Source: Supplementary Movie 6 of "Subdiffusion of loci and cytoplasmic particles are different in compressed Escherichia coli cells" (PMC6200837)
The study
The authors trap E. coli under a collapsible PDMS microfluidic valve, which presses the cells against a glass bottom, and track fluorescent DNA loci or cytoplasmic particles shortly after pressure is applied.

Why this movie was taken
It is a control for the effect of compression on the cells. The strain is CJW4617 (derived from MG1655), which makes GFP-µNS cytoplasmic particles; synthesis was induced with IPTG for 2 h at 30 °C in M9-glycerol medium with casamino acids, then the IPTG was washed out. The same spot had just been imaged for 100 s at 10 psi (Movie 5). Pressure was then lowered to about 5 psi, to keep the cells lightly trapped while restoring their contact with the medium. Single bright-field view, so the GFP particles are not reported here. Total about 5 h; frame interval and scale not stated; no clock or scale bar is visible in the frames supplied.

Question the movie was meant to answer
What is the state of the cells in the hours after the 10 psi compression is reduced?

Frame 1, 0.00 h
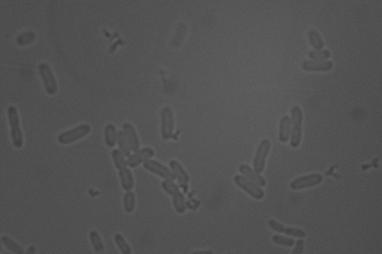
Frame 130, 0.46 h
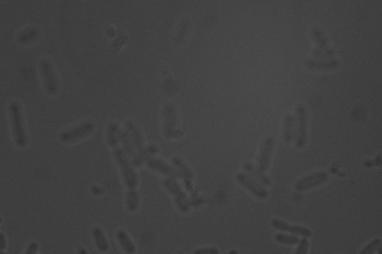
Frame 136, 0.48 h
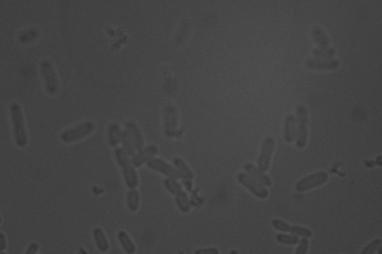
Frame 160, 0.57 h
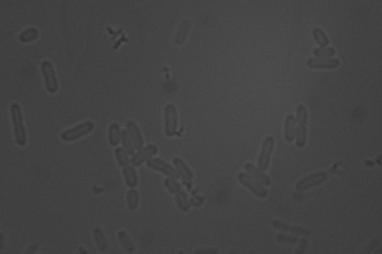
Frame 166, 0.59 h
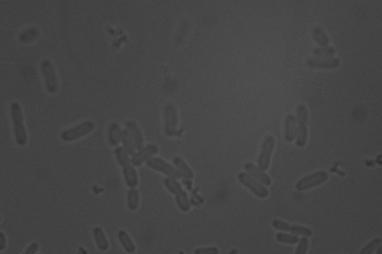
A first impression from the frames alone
A non-growing cell lies flank to flank with a growing, dividing cell. The shorter rod of this pair keeps nearly the same length from start to end and shows no clear waist, while the long rod touching it lengthens substantially and becomes two cells. The two share nearly the same pressure, medium supply and focus. This weakens local nutrient supply or local pressure as the sole explanation for uneven recovery, and points to cell-intrinsic differences such as damage, dormancy, GFP-µNS load or cell age. The notes follow the long partner but not this one.

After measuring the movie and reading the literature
One squeezed bacterium stalls beside a growing neighbour
After a squeeze was eased, one bacterium showed no measurable lengthening in five hours while the cell lying beside it grew by nearly half and split in two; why it stalled was not tested.

The cause of this cell's arrest could not be tested: there is no viability dye, no record before compression and no uncompressed control. What can be tested is growth.

When pressure on these E. coli was lowered from 10 to about 5 psi, most rods slowly resumed elongation. One short rod at right did not. An outline fitted through the movie gives 25.7 px in the first half hour and 25.4 px in the last (414 sharp frames), while the long rod beside it went from 40.4 to 58.5 px and became two cells. The same measurement finds growth in other rods, including short ones. The observation is confirmed, except that wall contact cannot be resolved.

Among 15 cells that could be followed, 2 did not lengthen: this one and a rod with debris at its end. One more gained only 8%, and an out-of-focus rod was flat but uncounted. The other cells resumed at different times; one was flat for about 2.5 h and then grew at 0.22 /h. Other movies are split. In Movie 4, after 20 psi, one rod gained 19% while its neighbour gained 2%, with weaker late fits. In Movie 2, after 15 psi, all five measured rods grew, which speaks against arrest as a regular result.

A growing cell beside a stalled one makes a smooth gradient of nutrient or pressure insufficient alone, so that part of the first reading is reasonable. A small height or adhesion difference remains possible, because distant cells show the same focus changes. Of the proposed intrinsic causes, visible GFP-µNS particles are not required: four of four cells with clear particles grew, and neither non-grower had one, though three growers also lacked them. Diffuse GFP is similar but blurred by image compression. Against equality of the two cells, both non-growers have slightly paler cores than two of the growers, but not than a third. Damage, dormancy, age and prior death cannot be separated.

The paper says these cells start to regrow and that cells survive in all data presented, with this strain tending not to survive above 10 psi. None of its four figures, nor the supplements, plots growth of single cells. Non-regrowing cells beside regrowing ones are known after starvation. I read this as a small, clean case of known variation in recovery, here seen after compression; it adds a caution to a control statement and no mechanism.

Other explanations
1. Visible GFP-µNS particle load: disfavoured as a requirement, about 0.05. Of nine cells measured in Movie 5, the 4 with clear particles (spot contrast 5-16, noise 0.10) all grew; the 5 without include both non-growers (0.73, 1.01) and 3 growers (particles sit in the outlined cells). Too few for a statistical association. Against this: the slow small rod at top right appears to have a spot, and a faint 2x3-pixel spot at (295,145) between the pair may be a dim particle or hot pixel. Diffuse GFP is similar (4.2 and 3.7 counts; debris rod 4.0; growers 3.0-4.5) but compression blocks blend the two touching rods.
2. Local pressure, height or adhesion: about 0.1. Edge contrast of the pair rises and falls together (r = 0.87 before 3 h), but distant cells reach 0.92, so this is not a height test.
3. Dead or arrested before compression: about 0.25, inside the broad class above. Core brightness: short rod 0.991-1.002 and debris rod 0.989-1.020 of background; long rod 0.96-0.99 and right rod 0.975-0.993; grower G overlaps at 0.986-1.005. So both non-growers have slightly paler cores than two growers, which could mean lower dry mass or death, or only focus and field position. No lysis is seen.
4. Cell-cycle stage: the long rod began longer and soon had a waist. Shortness alone is insufficient: short rods A (18 to 22.8 px before loss at the edge) and TR_mid (21 to 34 px) grew.
5. Tracking or focus artefact: below 0.03.

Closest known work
Nearest opened: PMC11773413 (passages): single E. coli MG1655 cells resume growth after starvation with different lags, and "non-regrowers" show no growth in 10 h while not excluding later growth. Same: isogenic regrowers and non-regrowers by time-lapse; differs: starvation, not compression. What is left as new is only the setting: side-by-side unlike outcomes after a brief squeeze. PMC4822139 (passages): heterogeneous growth resumption from stationary phase. PMC4471898 (passages): E. coli under about 5 psi keep growing at essentially unchanged rates; no non-grower count in the passages seen. PMC4873973 (passages): valve trapping of E. coli; abstract claims minimal perturbation; no non-grower found in passages seen. Abstract only: PMC5738893 (non-growing viable cells after antibiotic), PMC12802146 (aggregates and ageing).

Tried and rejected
First Movie 4 tracks were lost in defocus; a refit call returned nothing; local refits of early and late frames replaced them. In the main movie, tracks P and bl1 jumped to other objects and are unused; TR_low and E_left2 are used only before division, A only before it leaves the field. My earlier wording that the two rods looked alike in brightness was wrong: the long rod's core is slightly darker; withdrawn. Focus covariation was dropped as evidence of equal height because distant cells covary as strongly. The dense central cluster was not fully counted.

